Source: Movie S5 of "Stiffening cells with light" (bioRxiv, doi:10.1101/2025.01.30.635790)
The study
The authors measure the stiffness of living cells by pressing them against a flexible glass probe, and test what exciting fluorescent dyes with light does to cell mechanics and to reactive oxygen species (ROS).

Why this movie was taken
It shows the "12-cycle two-color" protocol on four human CD4+ T cells (columns 1-4), at room temperature. Each cell is held by a stiff micropipette (left) and pushed against a glass-bead-tipped microindenter (right). Top row: transmitted light. Bottom row: fluorescence, taken to be DCFH-DA, a ROS reporter that becomes fluorescent when oxidised (the available caption is cut off here). Cells also carry CellTracker Red, the dye excited as the light challenge. After every indentation there is a 200 ms blue snapshot at 2% lamp power; from cycle 3 on, 4 s of full-power green light follows. Fluorescence is sampled once per cycle, so the lower row may change in steps. Printed clock 00:00 to 01:32 (min:s). Scale bar 5 µm.

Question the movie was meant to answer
Over repeated cycles of indentation and green light, does the ROS-reporter signal change, and does the cell's response to being pressed change?

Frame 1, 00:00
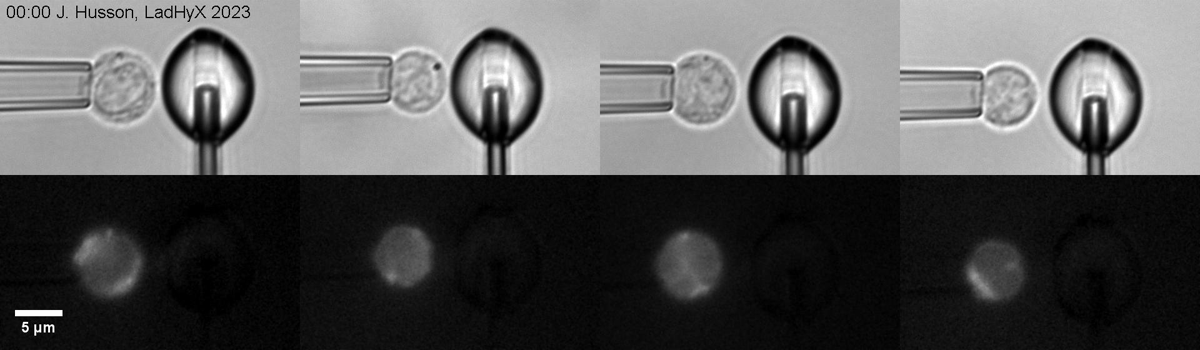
Four human CD4+ T cells, each about 6.5-7.5 µm across, are held by gentle suction at a micropipette mouth, facing a glass bead on a flexible shaft. A resting T cell is mostly nucleus inside a thin shell of cytoplasm, so its resistance to pressing is expected to come mainly from the actomyosin cortex under the membrane, with the nucleus contributing as indentation deepens. Esterases in the cell should trap DCFH-DA as DCFH, which oxidants convert to fluorescent DCF. CellTracker Red, bound to cellular thiols, absorbs the green light and could pass that energy to oxygen, making ROS inside the cell. The experiment asks whether this oxidative load builds up and alters the cortex.

At this point the cells look unstressed: they are round, smooth-edged and free of blebs, and none is being dented by its bead. All four already give a dim signal, presumably baseline DCF from normal metabolism, loading or the first blue exposure. It is brighter in patches near the cell edge, probably where cytoplasm and organelles such as mitochondria crowd beside the nucleus, although one focal plane cannot confirm this. Green light starts only at cycle 3, so the earlier cycles give each cell its own control, including for oxidation caused by the blue snapshots.

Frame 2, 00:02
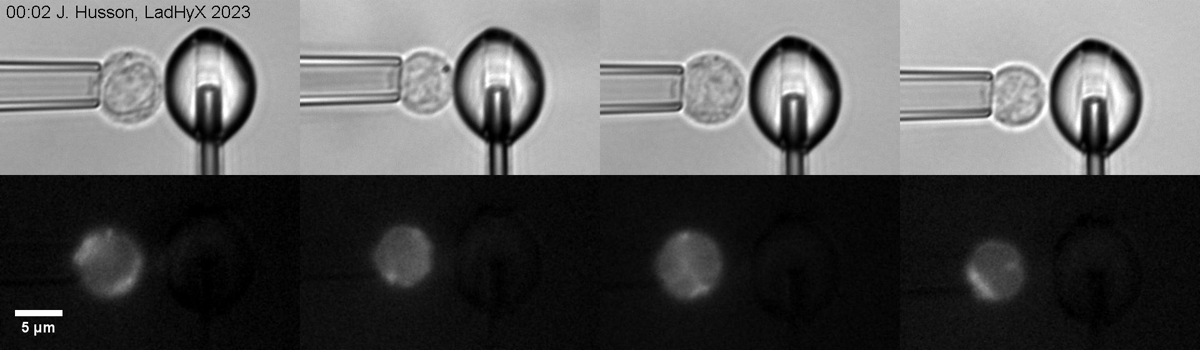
The first cycle of pressing is under way: each pipette has carried its T cell about 1 µm toward the bead. The first two cells have met theirs and begun to bear load, since both beads have shifted slightly away from the pipette and the second cell looks a little shorter along the pressing axis. The third cell is at or just short of contact, and the fourth still seems to have a narrow gap.

At such shallow depth, the second cell is probably resisting mainly through tension in its actomyosin cortex and by smoothing out spare membrane held in microvilli, before the nucleus is squeezed. Its dark granule near the membrane travels with it, and none of the cells blebs. This is an unchallenged mechanical baseline.

The DCF signal looks identical, but it is sampled only after each indentation, so this says nothing yet about whether pressing alone causes oxidation.

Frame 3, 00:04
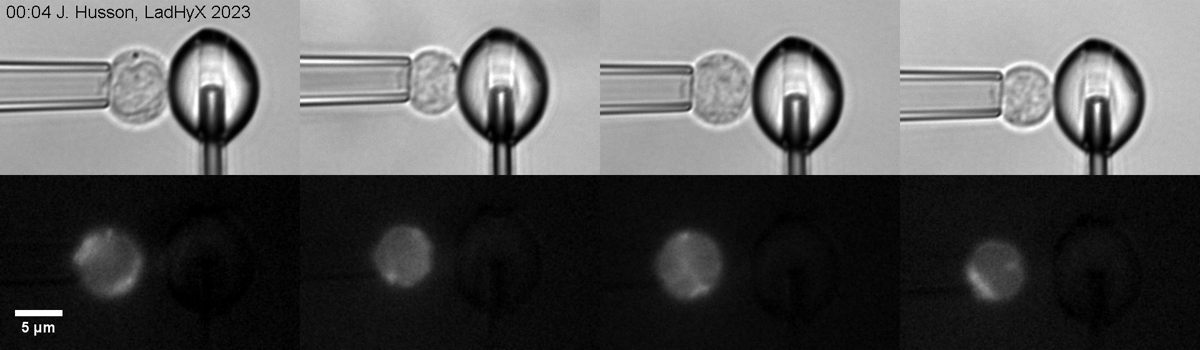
All four T cells are now bearing load, and each resists enough to push its bead back. The pipettes have advanced nearly another 1 µm, but the beads have moved only about 0.3 µm. The rest was taken up by cell deformation and, in the third and fourth columns, by closing any remaining gap. Bead deflection reports force, so this split between bead and cell motion reveals stiffness.

The second cell shows it best: it has shortened by roughly half a micrometre along the pressing axis, flattened against the bead and bulged slightly sideways. That fits an almost incompressible cell whose volume is displaced sideways, probably stretching the cortex and drawing on folded membrane; the nucleus may also be starting to contribute. Its granule now sits beside the contact and looks fainter, most likely because it left focus.

No cell blebs, so there is no sign of cortex rupture or detachment. The DCF image has not been updated.

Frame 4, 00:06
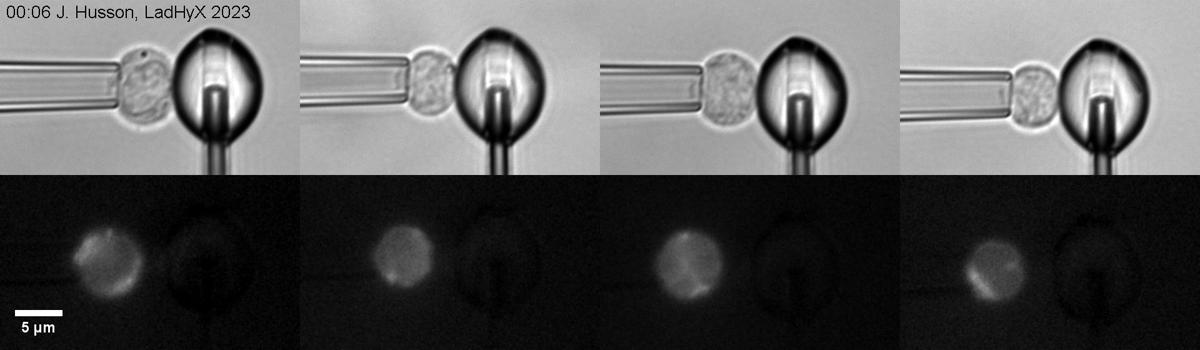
The first, third and fourth T cells are being pressed deeper, while the second has passed its peak load. In those three cells the pipette advances about 0.9-1 µm more but the bead yields only about 0.4 µm, so each cell gives up roughly half a micrometre of length. The third flattens visibly against the bead and widens slightly at right angles to the push, as expected if its volume is conserved while the cortex spreads the load. At this depth the nucleus, which nearly fills a resting T cell, is probably sharing the resistance.

The second cell's bead has sprung back about 0.3-0.4 µm, so it now carries less force. Its pipette no longer advances and may have retreated slightly, so unloading has probably begun; viscoelastic relaxation of the cortex and cytoplasm could also contribute. The cell remains flattened and has not yet rounded up.

None of the cells blebs. The DCF image is still the earlier sample, so it cannot report any response to this squeeze.

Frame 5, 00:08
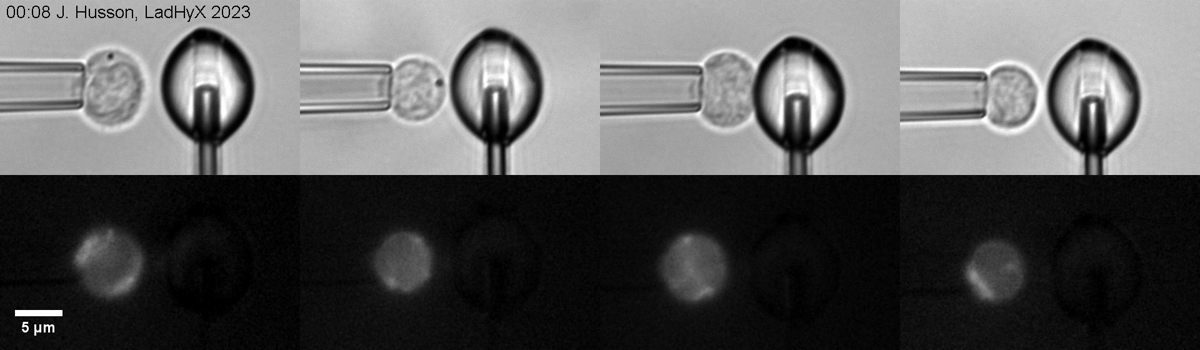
Three of the four T cells have been pulled off their beads, and they regain shape at different rates and to different extents. The second and fourth cells are closer to round, so most of their deformation was reversible, as expected if cortical tension and a compressed nucleus pull the cell back. The first cell has regained only about half a micrometre of length and remains wider across the pipette than along it, with a blunt front. That lag suggests slow viscous recovery of cytoplasm and cortex, though pipette suction may also hold it flat. No tether is visible, but the fourth cell's bead sits about 0.2 µm past its rest position, toward the withdrawing cell and across a clear gap. Fluid dragged by the fast withdrawal, or a tether too thin to see, could pull it, so weak adhesion is likely but not proven.

The third cell still touches its bead, which has crept back about 0.3 µm, so its load is falling through retraction, relaxation or both. The second cell's granule is back in view, supporting loss of focus earlier. No cell blebs.

All four DCF images have been refreshed, with brightness within about 5% of the first sample, so one more round of pressing and blue light gives no clear sign of oxidation. The third shows the cell clear of its bead, so the rows are not exactly synchronous.

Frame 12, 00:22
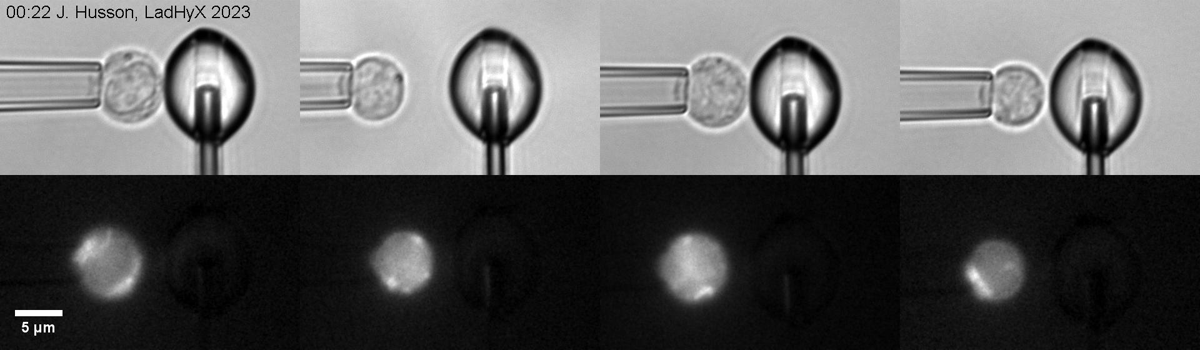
The T cells now contain about twice as much oxidised reporter, the first sign in this movie of rising oxidation. DCF rises in a single step at about 00:16, then holds until the next sample. The cell interior brightens about 2.1- to 2.2-fold in the second and third cells and 1.8- to 2-fold in the first and fourth, and in every cell it gains proportionally more than the edge patches. That fits DCF spreading freely through cytoplasm and nucleus, so the bright patches need not mark where ROS forms. The small differences between cells could reflect dye loading or antioxidant capacity, such as glutathione.

The cause is not settled. The previous pair of samples hardly differed although pressing and a blue snapshot separated them, so a sudden doubling points to something new, most simply the first excitation of CellTracker Red. In the stated protocol, however, green light follows the third snapshot, so repeated blue light, which can itself photo-oxidise DCFH, or pressing is not excluded.

Mechanically, all four cells still deform and recover without blebbing, and little has changed. For the same pipette advance, the second cell pushes its bead 0.61 µm at 00:12 and 0.66 µm at 00:20; the deepest recorded pushes of the first and fourth are within 0.1 µm of their first cycle.

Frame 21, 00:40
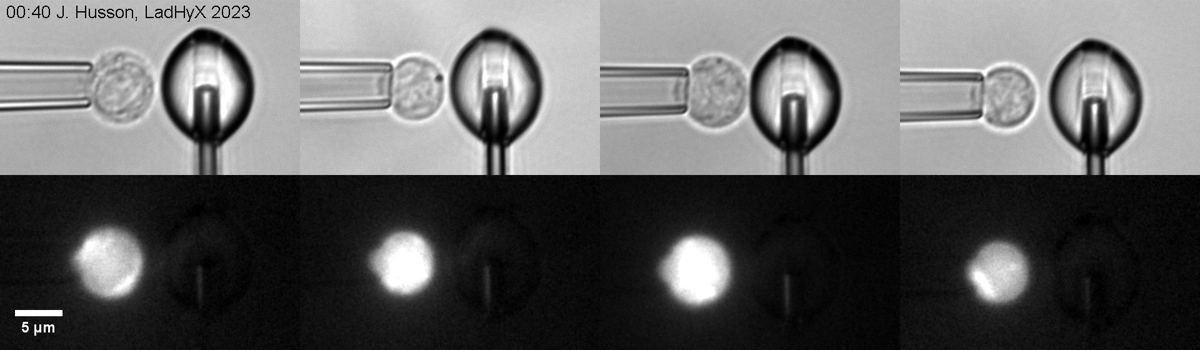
The T cells keep accumulating oxidised reporter, in steps at 00:24, 00:32 and 00:40 that are no larger than the first. In the first and fourth cells the interior is now more than three times as bright as at the start, but the gain per cycle is smaller than in the first jump. The second and third cells nearly saturate the image, hiding their patches and much of any further gain. Green exposure should have begun by this sixth sample, so ROS from excited CellTracker Red is the likeliest added source. DCF also integrates past oxidation, and blue light and pressing repeat too, so the cause is not isolated here.

The response to pressing is changing as well: the cells are becoming harder to dent. For the same pipette advance of about 2.1 µm, the second cell pushes its bead 0.76 µm at 00:28 and 0.81 µm at 00:36, up from 0.66 µm at 00:20, so the cell itself gives up less length. The first and fourth also push their beads farther at matched advances (0.98 and 0.87 µm at 00:36, from 0.86 and 0.80 µm at 00:26), and so does the third (0.55 µm at 00:34, from 0.46 µm at 00:24). Stiffening of the actomyosin cortex is the likeliest reading, though nucleus and cytoplasm share the load. Outlines stay smooth and bleb-free.

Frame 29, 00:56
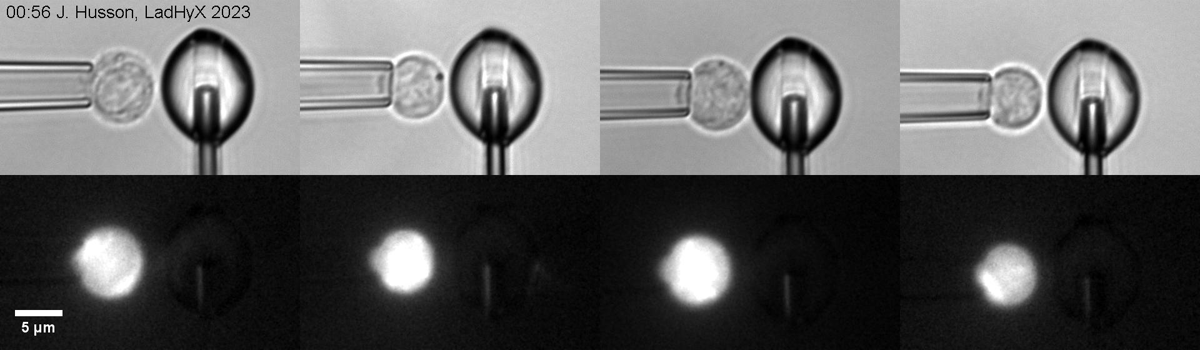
The T cells are still gaining oxidised reporter, though a continued rise is readable only in the two dimmer cells and is slowing. The interior of the first is about 12% brighter than at 00:40, now nearly as bright as its edge patches, and the fourth gains about 9%. The second and third were already near saturation, so their apparent plateau says little about whether oxidation has slowed. Green exposure should be recurring every cycle by now, so ROS from excited CellTracker Red remains the likeliest driver. Because DCF accumulates, the rise shows that oxidation is outpacing dye loss, not that the ROS level itself is climbing.

The cells also go on stiffening. At about the same pipette advance, the second cell pushes its bead 0.86 µm at 00:44 and 0.89 µm at 00:52, and the first 0.52 and then 0.56 µm at the same times. The third reaches 0.76 µm at 00:50, though its pipette went about 0.3 µm farther than one cycle before.

Their integrity holds. The second cell separates with no visible tether and is nearly round again soon afterwards; its granule returns to the same place at the membrane, so the cell has not rolled in the pipette. The second, third and fourth cells are each drawn well clear of their beads without tearing, and none blebs. So the cortex resists more while still recoiling elastically.

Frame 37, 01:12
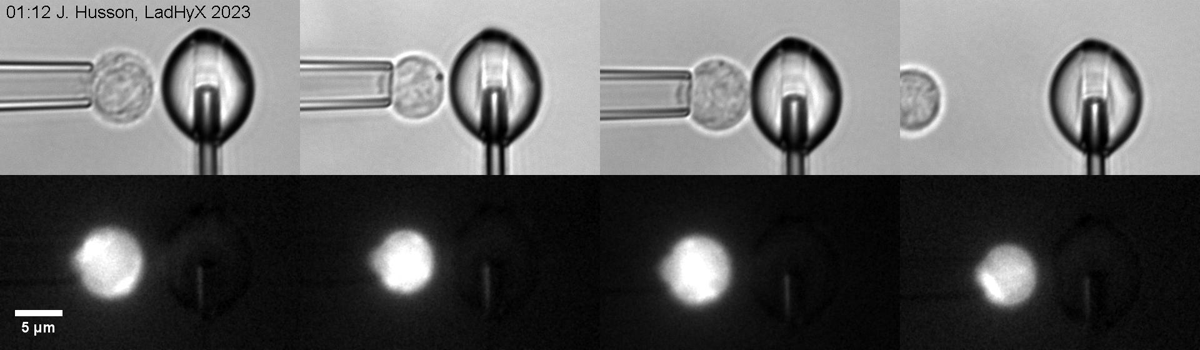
The T cells' net gain of oxidised reporter has levelled off and begun to reverse, although they should still be receiving green light every cycle. DCF in the first and fourth cells stays within a few per cent of its 00:56 level. The second and third have less clipped area, so their signal has slipped a little rather than merely hitting the display ceiling. This does not mean ROS production has stopped: most DCFH may already be oxidised, DCF may be leaking out or bleaching, or CellTracker Red may be bleaching and so making less ROS.

The stiffer state persists as DCF stops rising. The second cell now pushes its bead 0.94-0.96 µm for the same 2.1 µm advance. In the last micrometre of that push the bead moves nearly three times as far as the cell shortens; at 00:12 it moved slightly less than the cell did. The third pushes its bead about 0.85 µm and the first about 0.64 µm, both slightly more than a cycle earlier, so the change is now slow.

The cells remain intact and recoverable. The fourth pushes its bead 1.1 µm, then separates without a visible tether and is nearly round again within about 2 s. No blebs appear, so the accumulated oxidation has not visibly torn or detached the cortex.

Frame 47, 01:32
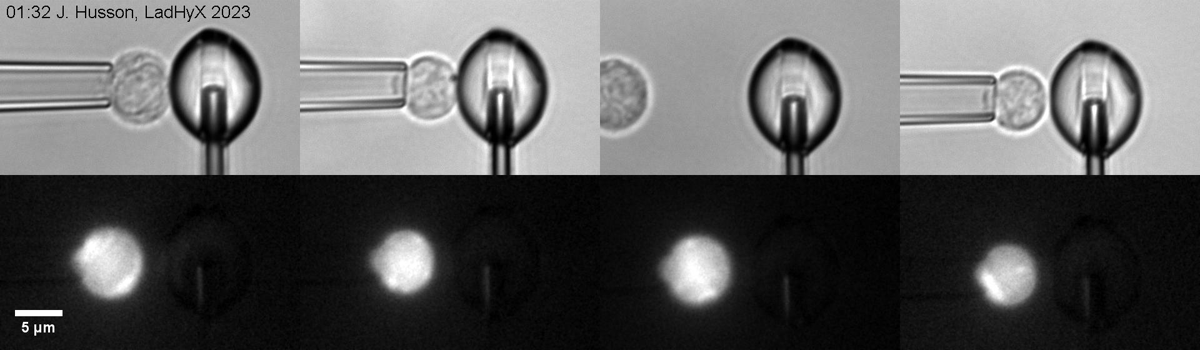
The T cells now lose oxidised reporter slightly faster than they make it. Between 01:12 and the last sample at 01:28, DCF falls by about 10% in the second and third cells, which show internal texture again, and by about 6-7% in the first and fourth. DCFH is probably running low while DCF bleaches or leaks out; fading CellTracker Red could also reduce ROS production. Falling DCF is therefore not evidence that the cells have recovered from oxidation. Because all four keep most of their signal, gross membrane rupture is unlikely.

The mechanical change does not fall with the dye. In the last full pushes the second cell moves its bead 0.97 µm for a 2.1 µm advance, against 0.61 µm at 00:12, and the third moves its bead 0.95 µm; the first reaches 0.71 µm, against 0.44 µm at 00:24. At 01:32 the first is again at 0.71 µm and the second is still part-way through its push. So the cells stay stiffer than before, as expected if oxidation changed the cortex lastingly rather than for as long as ROS is present, although that mechanism is a guess.

The third has pushed its bead and withdrawn without a visible tether; the fourth has separated, rounded up and approached again. None blebs.

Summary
Each CD4+ T cell resists pressing through its actomyosin cortex and probably its nucleus, while trapped DCFH records oxidation as DCF. From 00:02 to 00:06 the cells flatten and push back their beads; by 00:08 most are regaining shape. Twelve DCF samples, 8 s apart, match the twelve cycles. The first two are equally dim. DCF then doubles at 00:16 and rises in equal or smaller steps until about 00:48-01:04. The second and third cells nearly saturate by 00:40. Signal then slips by 7-17% from each cell's peak by 01:28, probably through DCFH depletion, DCF bleaching or leakage, or fading CellTracker Red. Meanwhile the cells become harder to dent: for a given pipette advance they move the bead farther and shorten less. They recoil without blebs, so the cortex appears to stay attached.

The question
Both change. The ROS-reporter signal rises in all four cells, then partly declines. The response to pressing stiffens: over the same 2.1 µm advance the second cell pushes its bead 0.61 µm at 00:12, 0.76 µm at 00:28 and 0.97 µm at 01:24. In the last micrometre of a push, bead movement per unit of cell shortening rises about fourfold in the second and third cells and about 2.5-fold in the first. The fourth rises too, but its start position shifts, so its late pushes are harder to compare. These are relative estimates from frames 2 s apart, not force curves. In the paper's Movie S3, a dark T cell loaded with DCFH-DA shows no comparable stiffening over four pushes while its illuminated partner stiffens several-fold, so pressing alone is an unlikely cause. The link to ROS is still a correlation here, because no cell goes without green light; in cancer cells, oxidative stress has been reported to stiffen the cortex through local F-actin assembly (PMC12342840).

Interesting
DCF doubles in the third sample, while the second cell's stiffening is clear only from its fourth push. Oxidation may come first and the cortex follow, or the third sample may be taken after the first green exposure. I am unsure; time-stamped snapshots, plus cells given blue only or green without CellTracker Red, would decide.

DCF falls late while stiffness stays high. The mechanical change may outlast the ROS, or DCF may simply be bleaching. In Movie S6 DCF likewise rises and then fades under continued light. I favour dye loss; pausing the green light and then pressing again, with a ratiometric sensor such as roGFP, would test it.

The second and third cells seem to grow a small projection at the pipette mouth, but in transmitted light the tongues in the second to fourth cells keep the same length, about 1 µm, throughout. Brighter DCF most likely reveals an existing tongue, with no sign that the cortex gives way to suction. A membrane dye at constant suction would confirm it.

